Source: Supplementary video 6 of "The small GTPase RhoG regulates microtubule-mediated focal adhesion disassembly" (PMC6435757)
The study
The authors stably silence the small GTPase RhoG with shRNA in SUM159 human breast cancer cells and compare them with cells expressing a non-targeting shRNA, looking at focal adhesions, cell shape, protrusions, actin and microtubules.

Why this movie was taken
It shows microtubule dynamics in a living RhoG knockdown cell; a companion movie shows a control cell. The legend heading says RhoG KD, though its next sentence says CTRL cells, probably a copying slip; the frames carry no genotype label. Cells transiently express fluorescent EB3 (EB3-mRFP in the legend, mCherry-EB3 in the methods), a marker of growing microtubule plus ends, shown in white on black. Single panel, confocal, cells in a glass-bottom dish. Scale bar 5 µm. The stated interval is 2.5 to 3 s for about 8.5 min, but the printed clock (min:sec) runs only from 00:00 to 04:54, so true timing is uncertain.

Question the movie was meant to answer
How do growing microtubule ends move, how fast and in what directions, in different parts of a cell with RhoG silenced?

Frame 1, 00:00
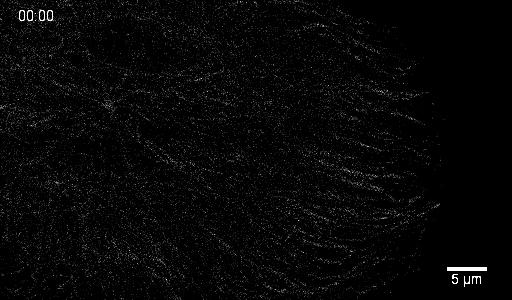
This SUM159 breast cancer cell maintains a microtubule array whose plus ends alternately grow and shrink. EB3 binds the nucleotide-dependent cap of freshly added tubulin, so in other cells it typically marks a growing end as a comet that fades when growth stops; at higher expression it also lines the lattice. Growing ends explore the cytoplasm, and in other migrating cells those reaching the edge guide trafficking and promote focal adhesion turnover. RhoG, known elsewhere to activate Rac through ELMO and DOCK180, could influence this by changing actin, adhesions or cell shape. The movie tests how ends travel when RhoG is silenced, assuming this is the knockdown cell.

At the start, the cell has a polarised array. EB3 concentrates in a small focus with faint fibres around it, probably the centrosome, next to a darker oval that may be the nucleus. Toward the free edge, roughly 40 µm away, EB3 marks many near-parallel streaks, mostly pointing outward, some curving and a few reaching the margin. Several extend for several micrometres, so they probably include labelled lattice or neighbouring ends in a shared track as well as single caps. The interior is dimmer and less ordered. Orientation suggests outward growth, but one frame cannot give direction or speed.

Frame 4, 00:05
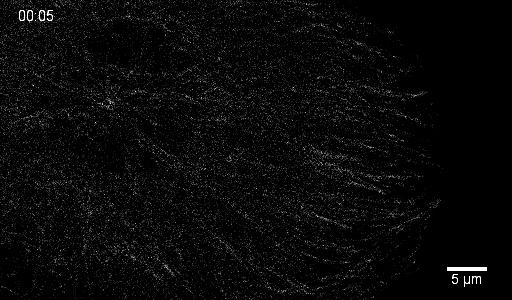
The microtubule array keeps its polarised layout while EB3 shifts along it, as expected if individual plus ends grow within a more stable set of tracks. Averaged over the outer cytoplasm, the EB3 pattern moves toward the free edge by about 0.4 µm, or roughly 0.1 µm/s on the printed clock, at the slow end of EB3 comets in other cells. One streak behind the edge seems to lengthen by 1-2 µm and ends brighter and more continuous, but that is more than the average shift predicts, so a neighbouring end or labelled lattice probably contributes. A short streak also brightens in the interior below the focus, and a fibre leaving the focus toward the dark oval begins to show a bright end at the oval's near rim, so growth may not be limited to the periphery.

The EB3 focus stays in place with fibres radiating from it, strengthening its identification as the centrosome. The margin does not visibly advance or retract, so these changes need no edge movement.

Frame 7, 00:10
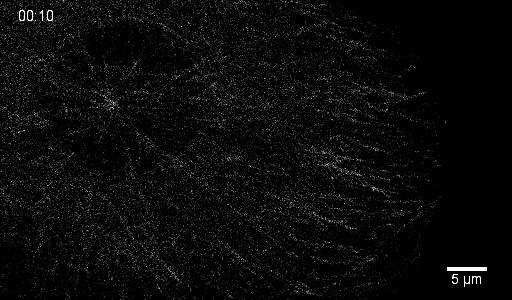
Microtubule ends in the outer cytoplasm keep growing toward the free edge, along paths the array already used. Averaged over that region, the EB3 pattern moves outward by about 0.6 µm in these 5 s, roughly 0.1 µm/s on the printed clock; single streaks appear to gain up to about 1 µm, but their steps are uneven and close to the noise. Another streak, in the part of the cell below the centrosome, shifts slightly away from it.

The clearest end is near the centrosome. A bright EB3 streak that started at the near rim of the dark oval now extends away from the centrosome over the oval, so growth there is under way on at least one aster fibre.

The centrosome stands out as a clearer aster, with fibres pointing several ways. The surrounding cytoplasm brightens in nearly the same proportion, so better focus explains this more simply than newly started ends. The oval is only about 10 µm long and other dark patches flank the aster, so my tentative nuclear identification is weak. The margin stays put, so growth here is not accompanied by visible protrusion.

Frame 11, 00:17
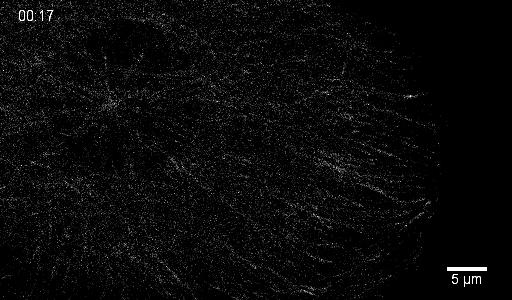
A growing microtubule end now crosses the dark oval: its EB3 streak extends from the centrosome side to well over the oval's middle by 00:17. At least one other aster fibre, beside it, also shows EB3 farther out than before. These fibres therefore carry growing ends, even if parts of them were already there, so the aster is sending ends away from the centrosome and not only looking sharper.

In the outer cytoplasm the ends behave less uniformly, as expected from dynamic instability, in which each end switches independently between growth, pause and shrinkage. The EB3 pattern as a whole still moves outward at roughly 0.1 µm/s, but the outer end of the bright streak followed so far advances by less than about 1 µm, so it may have slowed or paused. The neighbour below keeps its length until about 00:15, then loses EB3 over its outer part, probably because its cap was lost or it left the focal plane.

At the margin, EB3 concentrates in a compact spot on one streak, while an outward streak meets an oblique fibre farther along. Adhesions could capture ends there but are unlabelled. The margin shows no clear advance.

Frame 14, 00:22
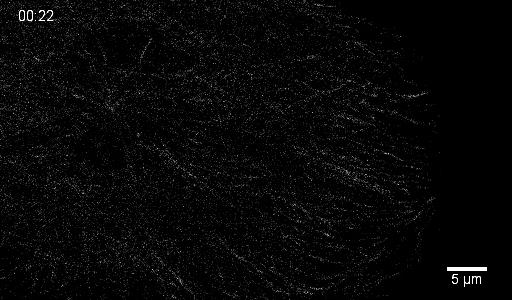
The microtubule crossing the dark oval keeps growing away from the centrosome. The outer end of its EB3 streak advances by about 1 µm in these 5 s, and its run since about 00:05 follows a nearly straight course at roughly 0.2 µm/s on the printed clock. Such a sustained run is what a single growing end would give. If the oval is a nucleus, the microtubule is probably passing over or under it.

At the free edge, the compact EB3 spot becomes a streak of about 3 µm that reaches the margin by 00:19, then advances little. That fits an end growing to the edge and slowing there, although faint signal already marked the track. Elsewhere in the outer cytoplasm the EB3 pattern still moves outward, by about 0.6 µm over the interval. Lower along the margin, the oblique fibre persists while the outward streak meeting it dims, so their contact may be brief.

The centrosomal focus fades together with the cytoplasm, probably from a change of focus, and the margin stays put.

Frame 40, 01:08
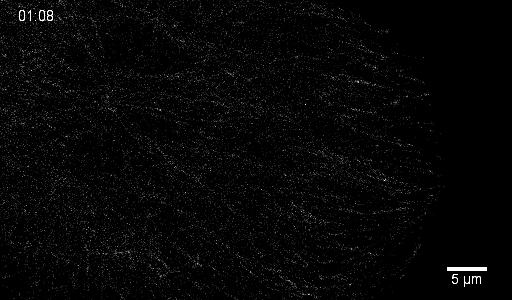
The microtubule array keeps its architecture over about 45 s while growing ends run outward along it. The clearest run is in the outer-cytoplasm bundle: from about 00:45 an EB3 front moves roughly 4 µm toward the free edge by 01:08, at nearly 0.2 µm/s on the printed clock, so the bundle's changing bright segments are moving ends on a lasting track. The end crossing the dark oval reaches its far rim by about 00:33 and its EB3 fades by 00:45-00:48. A second, curved streak then travels about 4 µm along the oval's flank, away from the centrosome, between about 00:30 and 00:53.

At the lower margin, several curved and oblique fibres converge on one point of the edge. EB3 stays strong there until about 01:02 and then weakens, though the tracks remain faintly marked. Farther along the margin, another end follows the edge itself, advancing only about 2-3 µm between 00:36 and 01:08. Adhesions or cortical actin could deflect or slow ends here, but neither is labelled.

The aster brightens around 00:36 and 00:55 along with the whole cell, so this is probably focus rather than nucleation. Any edge movement is under about 1 µm.

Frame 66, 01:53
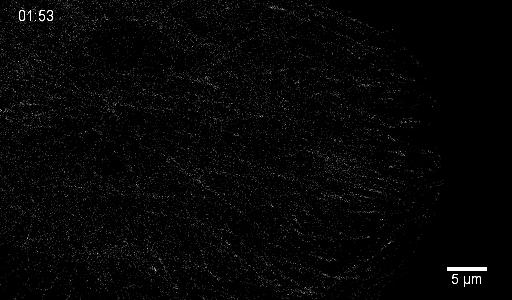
The outer-cytoplasm bundle again carries growing ends toward the free edge. The EB3 front that entered it earlier reaches its outer part by about 01:32, and a second front follows behind at a similar pace, nearly 0.2 µm/s on the printed clock, until about 01:46. The strong, nearly continuous EB3 from 01:30 to 01:44 is therefore mostly two successive waves of ends, and its break-up by 01:53 probably reflects their passing or losing caps. The whole cell also dims then, as it has about every 23 s, so focus contributes.

Nearer the free edge, one short streak advances by no more than about 2 µm between 01:35 and 01:53. That is about 0.1 µm/s, close to the average outward shift of the EB3 pattern in the outer cytoplasm, so it need not be paused.

The end following the lower edge does stall: its tip hardly moves from about 01:17 to 01:46, and its EB3 then fades. That fits an end held at the edge before stopping, or repeated arrivals there. Other curved paths behind it remain marked. The margin shows no clear advance, and fibres skirt the dark oval, whose identity remains open.

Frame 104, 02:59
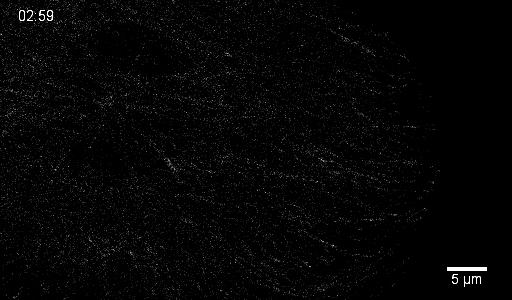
Growing ends continue to leave the centrosome and to run outward in the periphery. From about 02:26 an EB3 streak travels from just below the centrosome toward the lower front, covering roughly 5 µm by 02:59 at close to 0.2 µm/s on the printed clock; this is the longest run from the aster so far. In the lower outer cytoplasm, another streak moves toward the margin from about 02:41, covering roughly 2.5 µm between 02:45 and 02:59 at a similar speed.

EB3 again marks a fibre crossing the dark oval, on the path used before. This time its end advances only about 1.5 µm between 02:37 and 02:47 and about 0.1 µm/s overall, slower than the earlier crossing, so successive ends on one track need not grow at the same rate. Fibres radiate across a second dark area below the aster too, so these areas exclude most EB3 without blocking microtubules.

The lower margin has lost much of its EB3: the fibre along the edge is gone by about 02:15 and fewer ends reach that part of the rim. A few streaks still end close to the old edge, so this looks more like fewer growing ends there than a large retraction.

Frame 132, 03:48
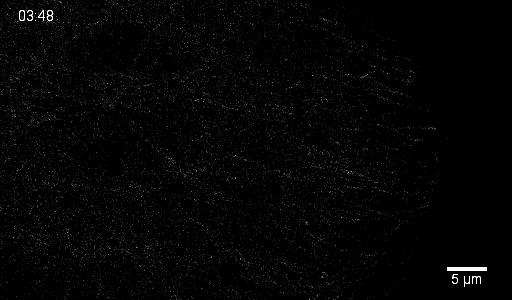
The end that left the centrosome before 02:59 keeps growing along the track toward the lower front. Its EB3 streak moves outward by about another 4-5 µm, still at nearly 0.2 µm/s on the printed clock, until roughly 03:20. EB3 then marks several micrometres of the track by 03:25-03:39 with no clear leading end, and only faintly by 03:48, so labelled lattice or later ends probably keep the path visible.

In the lower outer cytoplasm, the end that grew steadily before 02:59 probably continues for about 2 µm, more slowly, and is lost near 03:23. New short streaks then appear farther back on the same track, from about 03:20 and again near 03:37, which supports reuse of one path by successive ends. Toward the middle of the front, another end starts near 03:20 and runs outward at a similar speed. The end crossing the dark oval reaches the far rim by about 03:25.

The aster brightens with the whole cell around 03:36-03:39 and then fades with it, as in earlier cycles, so this is probably focus; a slower overall loss of signal is consistent with bleaching. The margin shows no clear advance.

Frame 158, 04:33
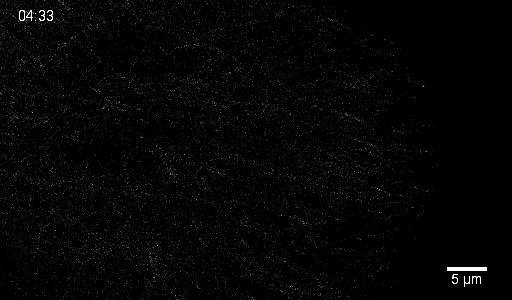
The microtubule array keeps its layout while growing ends again run outward along it. The end heading for the middle of the front reaches the margin by about 03:55. From about 04:05 another bright EB3 streak moves along the track below the centrosome, advancing roughly 2 µm by 04:23 at a little over 0.1 µm/s on the printed clock, so this path is used once more by a growing end. In the outer cytoplasm, EB3 follows a gently sloping track for roughly 10 µm or more around 04:30, aimed toward the lower front, but no single end can be followed along it. By 04:33 it is hard to see as the whole cell dims, so I cannot call it coordinated cap loss.

The centrosomal aster and the dark areas beside it sharpen together around 04:20-04:25, then become less distinct by 04:30. Such recoveries favour focus changes over nucleation as the cause of the repeated brightening, though each bright phase is weaker than those early in the movie, as bleaching would produce. Near the upper front, the converging streaks seen at 04:11-04:14 become faint, suggesting temporary contact or crossing. The margin shows no clear advance.

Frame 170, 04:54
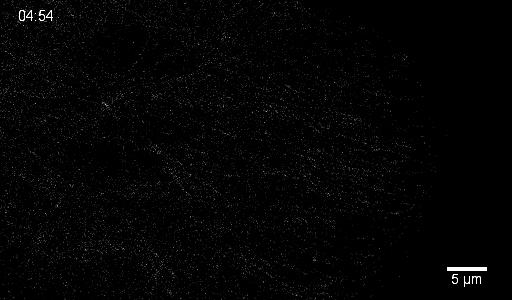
The microtubule array reaches the end of the movie with its main layout intact, and EB3 in the outer cytoplasm still shifting outward at roughly 0.1 µm/s on the printed clock. The track from below the centrosome toward the lower front again carries EB3, over about 3 µm at 04:33 and roughly 8 µm, in broken segments, by 04:54. Its outer part barely moves, while a bright segment appears farther back after about 04:50, so this is better explained by several ends or labelled lattice on a reused path than by one end growing steadily. The sloping outer track shows short segments at 04:37-04:47 that do not link into a clear run.

The aster sharpens with the whole cell around 04:40-04:44. It stays compact as the cytoplasm dims, so centrosomal EB3 persists, but there is no clear burst of nucleation.

The margin shows no clear advance, so ends renewed without visible protrusion. The speeds of roughly 0.1-0.2 µm/s would fall to about 0.06-0.12 µm/s if the movie really lasted 8.5 min. Whether silencing RhoG alters this behaviour requires the control cell.

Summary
This cell, assumed to be the RhoG knockdown, keeps a polarised microtubule array while renewing its growing ends. EB3 marks the probable centrosome, with fibres radiating from it, and many near-parallel outer streaks. The centrosome shifts by well under 1 µm.

Ends leave the centrosome repeatedly: one crosses a dark oval by 00:33, another follows its flank (about 00:30-00:53), one runs roughly 10 µm toward the lower front (02:26-03:20), and a later one reuses the oval path (02:37-03:25). Successive ends run along a 10 µm outer bundle (from 00:45 to 01:46). Lower in the outer cytoplasm, an end grows toward the margin (02:41-02:59).

The margin does not advance. At the lower rim, curved fibres converge on one point of the edge early on, but EB3 thins there after about 01:30 and the fibre along the edge is gone by 02:15. Fewer growing ends reach this rim; without a membrane marker a small retraction cannot be excluded.

The signal falls by about 40% overall, consistent with bleaching. The whole cell also brightens and dims every 13 frames, about 23 s on the clock. The companion control movie lacks this rhythm, so focus drift during recording is likelier than pulsed nucleation or video encoding.

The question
The movie answers this for direction and apparent speed. Growing ends move overwhelmingly outward, from near the centrosome to the edge, with no detectable inward stream; playing the frames backward reverses the pattern and shuffling them abolishes it. Direction is unresolved in the crowded interior below the aster. In 3T3 fibroblasts, too, growth near the margin is almost all edgeward [PMC6698575].

On the printed clock, the EB3 pattern moves at about 0.13 µm/s around the centrosome and mid-cell and 0.10-0.11 µm/s in the outer cytoplasm and last 5 µm. The clearest single ends run at roughly 0.1-0.2 µm/s. With the stated 2.5-3 s interval, all would be 30-40% slower. The decline toward the edge is modest and uncertain, whereas HeLa cells can slow about 2.5-fold [PMC4995097]. One end along the lower edge slowed and stalled (00:36-01:46).

The control cell, analysed the same way, also shows outward movement, at about 0.10 µm/s overall and 0.08 µm/s near its edge. With one cell each, different cell regions, uncertain timing and no genotype label in the frames, this does not show an effect of RhoG silencing.

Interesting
First, ends reuse the same tracks: the oval crossing, the bundle, the path below the centrosome and the lower outer path. The second oval crossing was slower than the first (about 0.1 versus 0.2 µm/s). Older microtubules may guide new ends, or ends may regrow after partial shrinkage. I am confident of the recurrence, not the cause. Imaging EB3 at low expression with a tubulin label would separate these.

Second, ends converge on one point of the lower edge and one follows the edge before stalling; later few ends reach this rim. Capture at adhesions or deflection by cortical actin could explain this, and their loss could explain the thinning. Confidence is moderate for the pattern and low for the cause. Co-imaging paxillin, actin and a membrane marker, with CLASP depletion, would test it.

Third, microtubules cross or skirt dark, EB3-poor areas beside the centrosome. These may be the nucleus, vacuoles or other organelles that microtubules pass over or under. I am fairly sure the areas persist, but unsure what they are. DNA and membrane dyes with z-stacks would identify them.

